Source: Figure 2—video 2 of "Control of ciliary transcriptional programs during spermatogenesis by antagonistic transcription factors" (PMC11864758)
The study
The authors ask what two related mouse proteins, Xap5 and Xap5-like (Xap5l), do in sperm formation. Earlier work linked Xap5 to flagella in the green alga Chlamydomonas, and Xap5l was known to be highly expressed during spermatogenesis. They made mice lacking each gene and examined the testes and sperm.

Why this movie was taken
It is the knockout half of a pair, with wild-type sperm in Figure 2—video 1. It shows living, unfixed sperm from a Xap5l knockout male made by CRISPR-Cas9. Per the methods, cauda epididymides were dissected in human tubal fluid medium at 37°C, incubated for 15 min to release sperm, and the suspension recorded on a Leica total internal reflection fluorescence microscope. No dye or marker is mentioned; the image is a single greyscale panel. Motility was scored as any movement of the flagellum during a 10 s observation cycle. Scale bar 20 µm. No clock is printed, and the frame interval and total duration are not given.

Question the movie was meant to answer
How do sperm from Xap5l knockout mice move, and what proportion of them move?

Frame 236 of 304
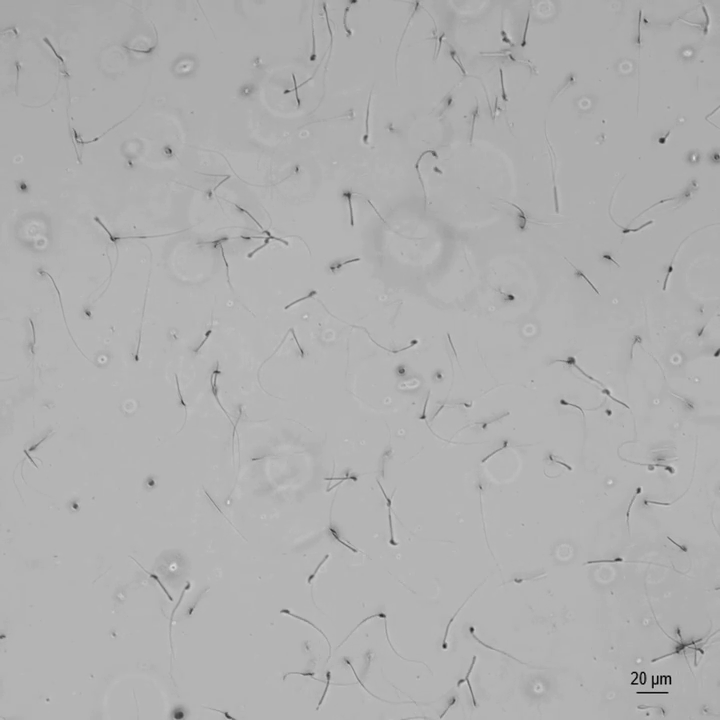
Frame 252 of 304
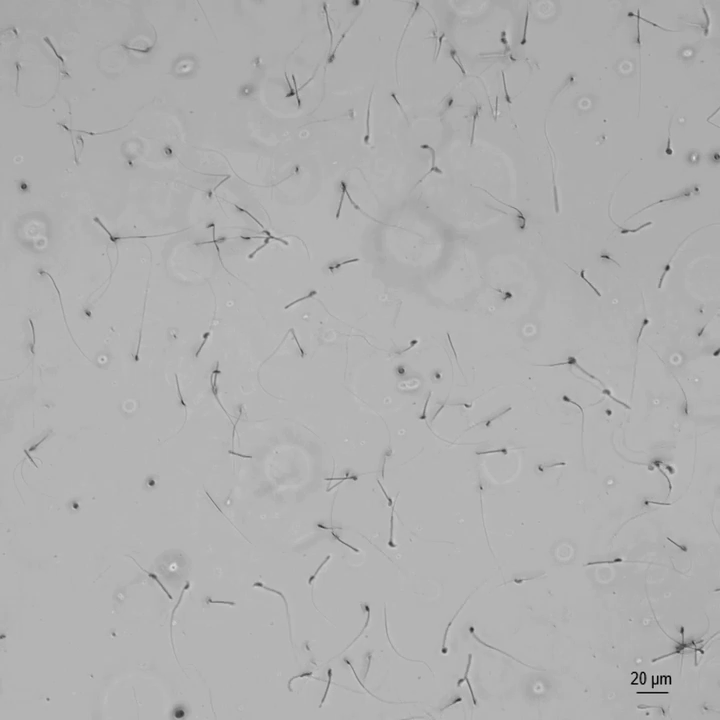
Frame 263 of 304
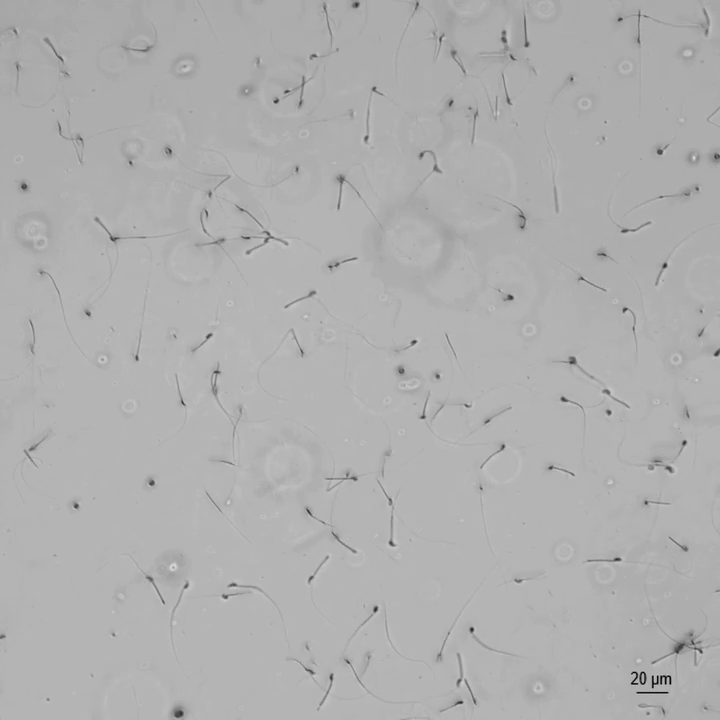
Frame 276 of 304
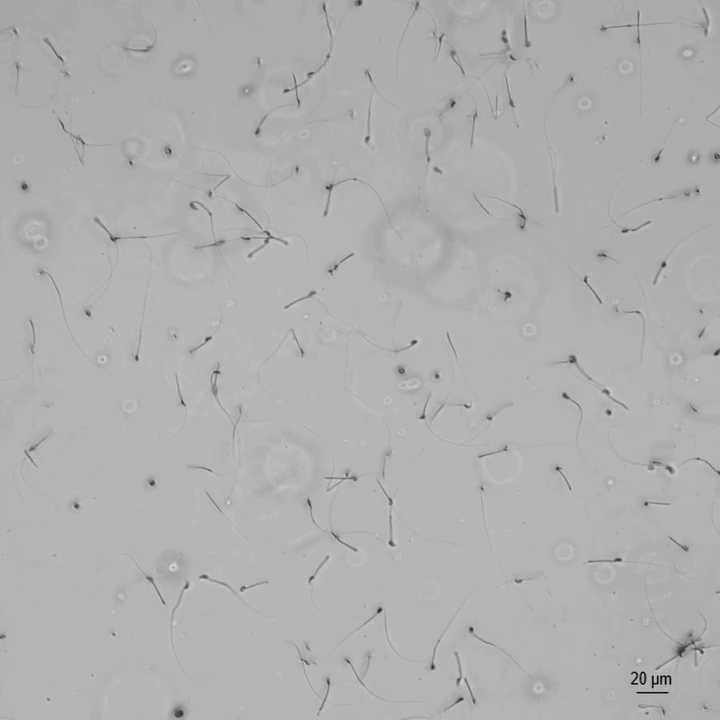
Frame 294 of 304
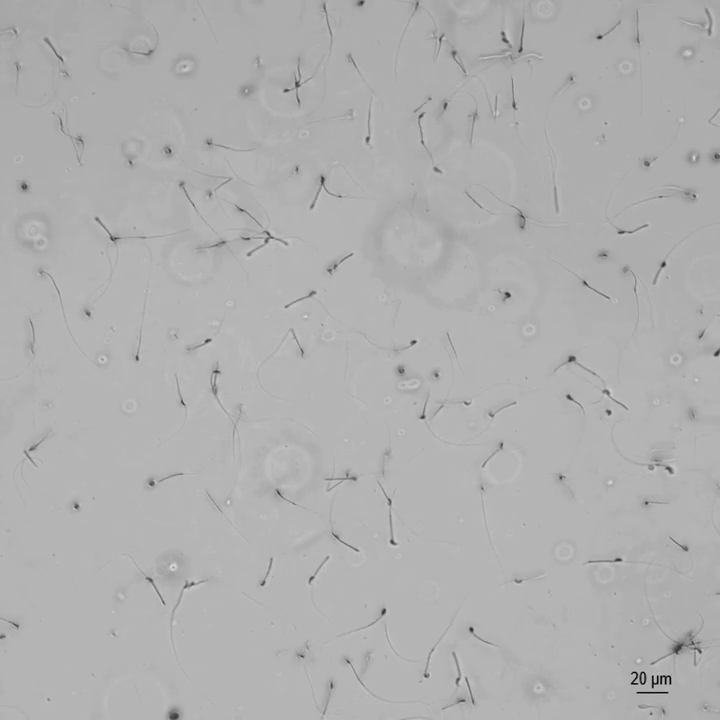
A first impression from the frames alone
A sperm still for about 240 frames, tail looped, abruptly changes posture and shifts away. Frames: this cell keeps the same tilt, with a faint tail loop beside it, in every sampled frame from 1 to 242. By 251 it lies differently and the loop is no longer clear. It then re-angles repeatedly (252, 259, 263, 276) and ends roughly 15-20 µm from its old place. Inference: a tail stuck to itself or to the glass may have come free, or a quiescent flagellum may have restarted. A passing swimmer dislodging it, or replacing it in the view, is the main alternative. This weakens my earlier note that no inactive cell clearly resumed beating, and implies that some still cells are restrained or paused rather than paralysed.

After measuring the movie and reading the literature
Folded sperm turns as neighbour's tail sweeps past
One folded, nearly still sperm from a Xap5l knockout mouse began to turn as a beating neighbour's tail reached it, shifted about 15 µm and went quiet again; whether it was only pushed or also moved itself cannot be settled from this movie.

This is one cell in one movie. It is a folded sperm: a rod of head and midpiece about 16 µm long, with the thin tail looped beneath it. Folded tails are a reported feature of Xap5l-knockout sperm (Figure 2E) and of other mutants such as Slc22a14.

The change of posture is real. Tracking shows the same cell throughout, with no newcomer. From frame 247 the rod turns from -26° to +33° by 257, back to -14° by 261, then to -66° by 275, and settles at -57°. Its midpoint ends 15.5 µm away. Of the 18 large turns in the movie (6° or more), 14 come after frame 246.

Two parts of the description fail. The cell was not still before: its angle wandered over 29°, with a 16° step at frame 60, while a stuck reference rod varied by 0.4° SD. And the loop did not open: it is seen again at 254-259 and 273-281 on the same side.

What caused the turning is not settled. A sperm anchored just above beats its long tail toward this cell. The tail reaches the rod tip at 247-248, as turning begins; it lies on the tip at frame 60 and reaches the head at 279, both with steps. After about 284 the cell is quiet again, which a lasting restart would not predict. In the wild-type movie one quiet sperm was shifted while a swimmer crossed it.

But contact is clear by eye at only 3 of 18 large turns and doubtful at 2 more; about 13 have none, including the big swings at 252-261. The tail also passes close at 97-98 and 170-172 with little effect. Three automatic tests found no significant link. Two of them cannot see the faint tail end at 247, so they neither show nor exclude contact.

I therefore claim only that turning began as a neighbour's tail arrived. Pushing, perhaps with loosening from the glass, is the likeliest cause at 0.5; the cell's own weak movement is at 0.3 and flow at 0.15. Force, depth, adhesion and motor activity are untested, and the frame interval is not given.

The paper does not mention the event in the passages and figures I opened. The nearest paper I opened describes mouse sperm sticking to glass and breaking free. Whether still knockout sperm are paused or paralysed is not answered. One caution follows: 'any flagellar movement in 10 s' could count a pushed cell as motile.

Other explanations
1. Weak self-movement or a brief restart, alone or after being freed. For: most large turns (about 13 of 18) lack visible contact; swings at 252-261; changing loop aspect and a faint arc above the rod at 255-257. Against: onset as the neighbour's tail arrives; no travelling bend resolved; quiet after about 284. About 0.3. Needs faster, sharper film and a viability dye; cannot be run here.
2. Flow from moving neighbours without contact. For: beating tails all around, a folded swimmer 25-45 µm to the right at 243-256. Against: nearby objects stay put. About 0.15.
3. A tail stuck to itself opening. Against: loop seen again at 254-259 and 273-281. About 0.03.
4. Replacement by another swimmer. Against: continuous tracking, constant rod length. About 0.01.
5. Drift, splice or codec artefact. Against: stable reference rod. About 0.01.

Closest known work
Nearest opened: PMC4440731 (passages): mouse sperm stick continuously or intermittently to glass, and some break free. Same: holding and release on glass. Differs: the freed cells were hyperactivated ejaculated wild-type sperm; few epididymal sperm stuck; no neighbour involved in the passages read.
PMC5095606 (opened passages): Slc22a14 KO sperm folded 180° at the midpiece-principal piece junction, motility reduced. Same folded form; no displacement event in the passages read.
PMC4992151 (not opened, abstract): swimming flagellates move passive particles through rare close encounters. Same physical idea; algae and particles.
PMC9546881 (opened passages): models immotile sperm as fixed objects.
PMC9126596 (opened passages): Tulp2 KO, abnormal tails and motility. PMC8159377 (opened passages): tethered beating mouse sperm, no stop-start event in the passages read.
Left as new: only one example in a folded Xap5l-knockout sperm.

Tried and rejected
Against my reading: three contact-versus-turning tests gave no significant link. The rod-side test missed the contact visible at 247; the tail tracer lost the faint tail end at 247-248 and 272, and also placed frame 60 at 8.7-15 px. Counts of contact by eye were made knowing the outcome. Close passes at 97-98 and 170-172 gave little turning.
Dropped: correlation with the median image (dominated by slow drift) and a first segmentation that broke at 249-257. A screen for lost static objects flagged 9 of 106 KO and 3 of 28 WT objects but not the target; displayed hits were slow drift, floating bodies or cells crossed by others. The reference-rod run stopped with an error after four rods; only rod A was a clean control.

